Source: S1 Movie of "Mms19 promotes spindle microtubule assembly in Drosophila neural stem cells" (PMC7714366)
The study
The authors compare wild-type Drosophila larvae with larvae mutant for the gene Mms19, and ask what this gene does in dividing neuroblasts (neural stem cells) of the larval brain.

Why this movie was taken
It is the wild-type recording for measuring how long neuroblast mitosis takes. The brain was dissected from a larva, mounted in a steel chamber and filmed live on a spinning disk confocal microscope with a 63x objective. The only marker is EB1::GFP (green), which binds and tracks the growing plus ends of microtubules. Single panel. The clock printed in the frames is in minutes, with 0 at the onset of nuclear envelope breakdown, which the authors recognise by GFP signal appearing in the nuclear region; it reads -1 min in the first frame and 8 min in the last. The methods give one stack per minute, planes 2 µm apart; whether the frames are projections or single planes is not stated, and the file has 12 frames, so some clock times may repeat. Scale bar 5 µm.

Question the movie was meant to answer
How does the EB1::GFP signal in a wild-type neuroblast change during mitosis, and when?

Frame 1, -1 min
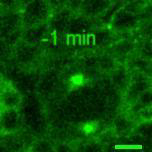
The cell at the centre is a larval brain neuroblast, a stem cell that in other work divides asymmetrically into a large renewed neuroblast and a small ganglion mother cell. To divide, it must turn its microtubules into a bipolar spindle, attach and align its chromosomes, separate them and cut itself in two. EB1::GFP rides on growing plus ends, so its signal reports where microtubules are polymerising, over a haze of unbound cytoplasmic protein; chromosomes and tubulin are unlabelled. This wild-type recording sets the normal timetable against which Mms19 mutants can be judged.

One minute before nuclear envelope breakdown, the neuroblast is in late prophase. Its two centrosomes have already separated to opposite sides of the nucleus, about 9 µm apart, and each carries a compact, intense EB1 focus, meaning that many microtubules are growing from it. The nucleus between them is the darkest part of the cell because its envelope still keeps EB1 and tubulin out, and no spindle fibres cross it. The foci differ somewhat in size, which could reflect the centrosome asymmetry known in neuroblasts or simply different depths in focus. Neighbouring cells show only diffuse signal and small specks, as expected if most are in interphase or differentiated.

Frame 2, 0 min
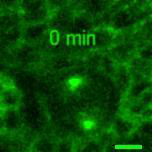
The neuroblast is starting to open its nucleus, which turns mitosis from prophase into prometaphase. EB1::GFP now forms a faint haze in the formerly darkest nuclear region, clearest beside the lower centrosome, so the envelope has become permeable and soluble EB1, presumably with tubulin, is leaking in. In other work on larval neuroblasts, the nuclear pores come apart at this point while a perforated, multilayered envelope stays around the spindle without acting as a diffusion barrier (PMC8491657). The haze at the nuclear centre only matches the surrounding cytoplasm and has no fibres, so this is the beginning of entry rather than a formed spindle. The stronger haze beside the lower pole could mean earlier opening there, or the first microtubules growing inward from that centrosome.

Both centrosomes keep intense EB1 foci, so microtubule growth there continues. The upper focus has become a wedge pointing toward the nuclear side, perhaps the first microtubules growing inward to search for kinetochores. The two foci are now about 8 µm apart instead of 9, possibly because the weakened nucleus no longer holds them apart, although a tilt in depth could also shorten the distance.

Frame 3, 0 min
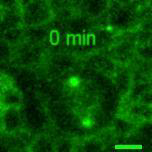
The neuroblast is moving into early prometaphase: its nuclear region is filling with EB1 and probably with the tubulin needed to build a spindle there. The haze that was clearest beside the lower centrosome now spans most of the space between the two poles, with faint, uneven strands fanning inward from the lower one. These strands may be the first microtubules growing among the chromosomes, but they are too weak to call a formed spindle. The flanking cytoplasm stays dark and is now about a third dimmer than the nuclear region, so EB1 is gathering between the poles beyond the equal level that leakage alone would give. It probably binds new microtubule ends, although the remaining membranes, which keep vesicles and mitochondria out (PMC8491657), may also leave more room there for soluble protein.

Both centrosomes remain strong sites of growth and still sit about 8 µm apart. The upper focus is round again, which weakens my earlier reading of its wedge as inward-growing microtubules. The clock repeats 0 min although the image differs, probably because it drops fractions of a minute and less than a minute has passed.

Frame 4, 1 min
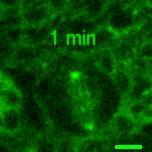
The neuroblast has begun turning the open nuclear region into a bipolar spindle, which places it in prometaphase. EB1::GFP now fills a continuous body about 4–5 µm wide that runs from one centrosome to the other. It is stronger than the earlier haze and carries lengthwise streaks and small patches in its middle, so many plus ends are probably growing among the chromosomes, not only at the poles. The body is about twice as bright as the dark cytoplasm on both flanks, which argues against simple leakage of soluble EB1 and favours binding to microtubules, though organelle-free space inside the remnant membranes could add to it.

The poles have moved from about 8 to nearly 10 µm apart, reversing the earlier shortening. Sliding of antiparallel microtubules by kinesin-5, or cortical dynein pulling, probably drives this, although a change in tilt could contribute. Both centrosomal foci, especially the lower, are smaller, perhaps because growth is shifting into the spindle or because focus has changed. Chromosome attachment and alignment cannot be seen.

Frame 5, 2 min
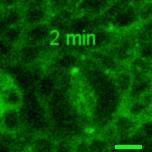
The neuroblast is lengthening its prometaphase spindle and shaping it into a spindle form. Its poles have moved from nearly 10 to about 11.3 µm apart, so the separation begun in the last interval continues. Both poles shifted outward by similar amounts along the same axis, which favours real elongation, through kinesin-5 sliding, cortical pulling or both, over a change in tilt.

EB1::GFP now fills a tapered body, about 5 µm across at its widest and brightest in the middle. Growing plus ends are therefore probably concentrated among the chromosomes, fed by polar microtubules and perhaps by nucleation near chromatin or on existing fibres. Both centrosomal foci are again smaller and weaker than before breakdown, supporting a shift of growth into the spindle, though focus could contribute. The lower focus is flattened and separated from the body by a dimmer gap, where microtubules may be present but have few growing ends, or lie out of plane. Whether chromosomes have aligned remains unknown.

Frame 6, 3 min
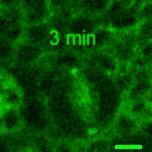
The neuroblast has stopped lengthening its spindle and is now packing more growing microtubules into it, as expected in late prometaphase approaching metaphase. Its poles remain about 11.5 µm apart, after separating quickly over the previous two minutes, so outward sliding and pulling are probably now balanced by inward forces, including tension across attached chromosomes.

EB1::GFP is brighter in the spindle body, where a dense streak runs from near the upper pole to the middle, while the upper centrosomal focus has weakened further. This supports the earlier idea that growth is shifting from the centrosomes into the spindle, perhaps through augmin-dependent branching from existing fibres, and the streak may be bundled microtubules. The half nearer the lower pole is fainter and its dim gap persists. That could reflect the unequal spindle halves known in neuroblasts, but a slight tilt would look the same. No midline gap or furrow marks anaphase, and chromosome alignment still cannot be judged.

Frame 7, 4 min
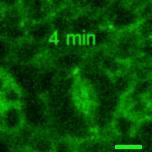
The neuroblast is holding its spindle at a steady length while growing microtubule ends gather in the central body, which fits late prometaphase or metaphase. Its poles are still about 11.5 µm apart, so a second minute without elongation supports the idea that outward and inward forces are balanced. Such a spindle can keep its length while its microtubules turn over, adding subunits at plus ends and losing them near the poles.

EB1::GFP now fills a more compact, sharper-edged body about 5 µm wide and 7 µm long, with several short lengthwise streaks instead of one dense streak. Growth is probably spread across many fibre bundles, including those ending at kinetochores. The body's lower part has brightened, which weakens my earlier suggestion of unequal spindle halves. The lower centrosomal focus is fainter and ragged, and each pole joins the body only through a thin or dim stretch. No midline gap or furrow suggests anaphase; chromosome alignment remains unseen.

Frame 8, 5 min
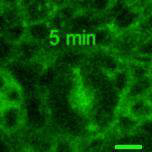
The neuroblast is holding a bipolar spindle while its growing microtubule ends concentrate around the equator, the pattern expected at metaphase. EB1::GFP has drawn in from the 7 µm-long streaked body to a denser patch about 5 µm long and 4–5 µm wide, centred almost midway between the poles. Plus ends from both half-spindles probably meet there, some at kinetochores and others in overlapping fibres. The half toward the upper pole has narrowed to a continuous tapering stalk, perhaps because motors such as dynein or Ncd are gathering fibres at the pole, though a change in focal plane could also separate it from the wider body.

The poles are about 11 µm apart, marginally closer than before and within measurement uncertainty, so the spindle is not elongating. The lower centrosomal focus is compact again, so its earlier ragged look does not mark a steady loss of microtubule growth there. The equator shows no gap and the cell no furrow, so anaphase is not evident; chromosome alignment remains an inference.

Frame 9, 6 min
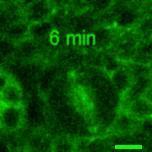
The neuroblast is still holding a bipolar, metaphase-like spindle, with its poles about 11 µm apart for another minute. This steady length, with no gap across the equator and no furrow, gives no sign that anaphase has begun, although chromosome separation without pole movement could go unseen. The cell may be waiting for the spindle checkpoint to be satisfied.

EB1::GFP has spread from the compact equatorial patch into a body about 6 µm long, with a bright lengthwise streak along one side and faint fibres reaching toward the lower pole. Plus ends are probably still growing along many bundles as fibres turn over. The upper stalk has given way to a round centrosomal focus beyond a dim gap, so my suggestion of lasting fibre gathering there now looks weaker than a passing change in growth or focus.

The pole-to-pole axis appears turned by 5–7°, perhaps from cortical dynein pulling on astral microtubules. Neighbouring cells have not shifted, but the upper pole was drawn into the stalk a minute ago and its position was uncertain, so part of the turn may not be real.

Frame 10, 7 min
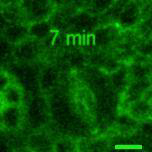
The neuroblast is redistributing microtubule growth through its whole spindle and may be starting to lengthen it, which fits late metaphase or the very start of anaphase. The bright lengthwise streak has given way to a fainter, more even EB1::GFP body about 8–9 µm long and 4–5 µm wide, with several fine fibres and a curved one along its flank. Growing ends are therefore probably less concentrated near the equator. Neighbouring cells have not dimmed similarly, so bleaching is an unlikely cause, but a shift in focus could thin the signal.

The poles are about 11.7 µm apart, up from 11. That could mean kinesin-5 sliding is beginning to outweigh inward forces, as when cohesin is cut, but it barely exceeds the earlier plateau of 11.5 µm. No clear equatorial gap or furrow confirms anaphase. The spindle axis has stayed put, so last minute's small turn was not the start of sustained rotation.

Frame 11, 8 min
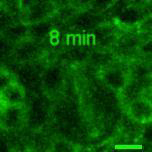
The neuroblast has probably entered anaphase, because its spindle is lengthening and thinning while the cell changes shape around it. The poles have moved from about 11.7 to 13 µm apart, clearly beyond the range held since 3 min, and the upper pole made most of the movement. In anaphase, loss of cohesin lets sister chromatids part while sliding of overlapping microtubules drives the poles outward.

EB1::GFP has changed from a broad, fibrous body into a faint, slender band, with a narrow streak through the middle and a wider patch toward the lower pole. Neighbouring cells keep their brightness, which argues against bleaching. In fly S2 cells EB1 also falls across the whole spindle as elongation begins (PMC3080273), so fewer plus ends are probably growing here.

The cell has also become pear-shaped. The neighbours on either side of its upper half have each moved inward by almost 1 µm, while the dark cytoplasm around the lower pole has widened. This may be the first sign of unequal cleavage, in which the narrow half becomes the ganglion mother cell. In other work on neuroblasts furrowing begins about 2 min after anaphase onset, usually shifted toward the basal side (PMC4544045). Without a membrane marker, a sharp furrow cannot be seen, and pushing by neighbours remains possible.

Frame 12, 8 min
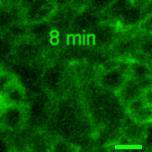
The neuroblast is carrying anaphase further: its poles have moved from about 13 to nearly 14 µm apart along the same axis, mostly by outward movement of the upper one. This step is small, but it continues the lengthening that began after 6–7 min, which strengthens the anaphase reading. Midzone sliding, cortical pulling on asters, or both probably drive it.

The spindle body has thinned again. The wider EB1::GFP patch toward the lower pole has given way to a slender, oblique strand, while the upper half is only a diffuse haze. Fewer plus ends are probably growing there as kinetochore fibres shorten, leaving a few bundled fibres between the poles, although focus could contribute. The lower pole now carries a short fork of signal and the upper a flattened cap, perhaps growing astral or polar fibres.

The cell keeps its pear shape. Cytoplasm or neighbouring tissue of medium brightness now borders the spindle on both sides of the narrow upper half, while the broad lower half keeps its dark flanks. This supports unequal cleavage, with the upper end probably the future ganglion mother cell, but no sharp furrow or compact midzone is visible and separation of the daughters is not shown. The clock repeats 8 min, probably by dropping fractions, so the step lasted less than a minute.

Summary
A neuroblast divides by moving microtubule growth from two centrosomes into a bipolar spindle, holding that spindle under balanced forces, then lengthening it to separate its chromosomes. At -1 min, EB1::GFP marked strong plus-end growth at two separated centrosomes, and the intact envelope kept it out of the nucleus. At 0 min the envelope became permeable and EB1 entered, first clearly beside one pole. By 1 min a faint bipolar body joined the poles, and by 2 min it was a tapered spindle. Its poles moved from about 8 to 11.3 µm apart by 2 min, probably through kinesin-5 sliding and cortical pulling.

From 2 to 7 min the spindle kept a length of about 11–11.7 µm while its EB1 pattern kept changing, as expected of a late prometaphase to metaphase spindle whose microtubules turn over. At 8 min the poles separated to 13 and then nearly 14 µm and the body faded, so anaphase had probably begun. The cell became pear-shaped at the same time, narrow around the upper pole and broad around the lower, which suggests unequal cleavage was starting. Chromosomes and membranes were unlabelled, and no sharp furrow or separated daughters appeared.

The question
EB1::GFP begins as two centrosomal foci around a dark nucleus (-1 min), enters the nuclear region (0 min), and fills a bipolar spindle by 1–2 min. It becomes strongest in the spindle body at about 3–6 min, while the foci weaken. The body is fainter and more even at 7 min and a thin strand between receding poles at 8 min. Neighbouring cells keep their brightness, so bleaching does not explain the loss.

The movie answers the question partly. Nuclear entry and spindle assembly are clear in the -1 to 2 min frames. Anaphase onset, between about 6 and 8 min, is inferred from pole separation and fading. Metaphase onset cannot be timed, and cytokinesis is at most beginning at 8 min. The repeated 0 and 8 min labels probably mean that frames are slightly less than a minute apart and fractions are dropped.

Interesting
1. The centrosomal EB1 foci weaken at least threefold from 0 to 3 min, starting as EB1 first fills the nuclear region. Growth may shift to augmin- or chromatin-dependent nucleation, or the spindle may compete for EB1. I am fairly confident of the change, less of its cause. Full-depth EB1 comet counts, with and without augmin, would test it.

2. The poles approach from 9 to 8 µm at nuclear opening, then separate. The nucleus may hold the centrosomes apart until it softens, before sliding takes over. Confidence is low, because tilt could shorten the distance. Three-dimensional centrosome tracking with a nuclear envelope marker would test it.

3. From 7 min to the end, the upper pole makes about 1.7 of the 2 µm of separation, as the cell narrows around it and widens around the lower pole. In other neuroblasts, unequal cortical expansion shifts the furrow toward the basal side (PMC4544045), so the upper end may be the future ganglion mother cell. Neighbours at a distance stay still, so drift of the field is unlikely, but tilt or movement of the whole cell could mimic unequal pole motion. Confidence is moderate for the shape change and low for its meaning. Tracking both poles against a membrane and a polarity marker in many cells, then cutting astral microtubules by laser, would test it.

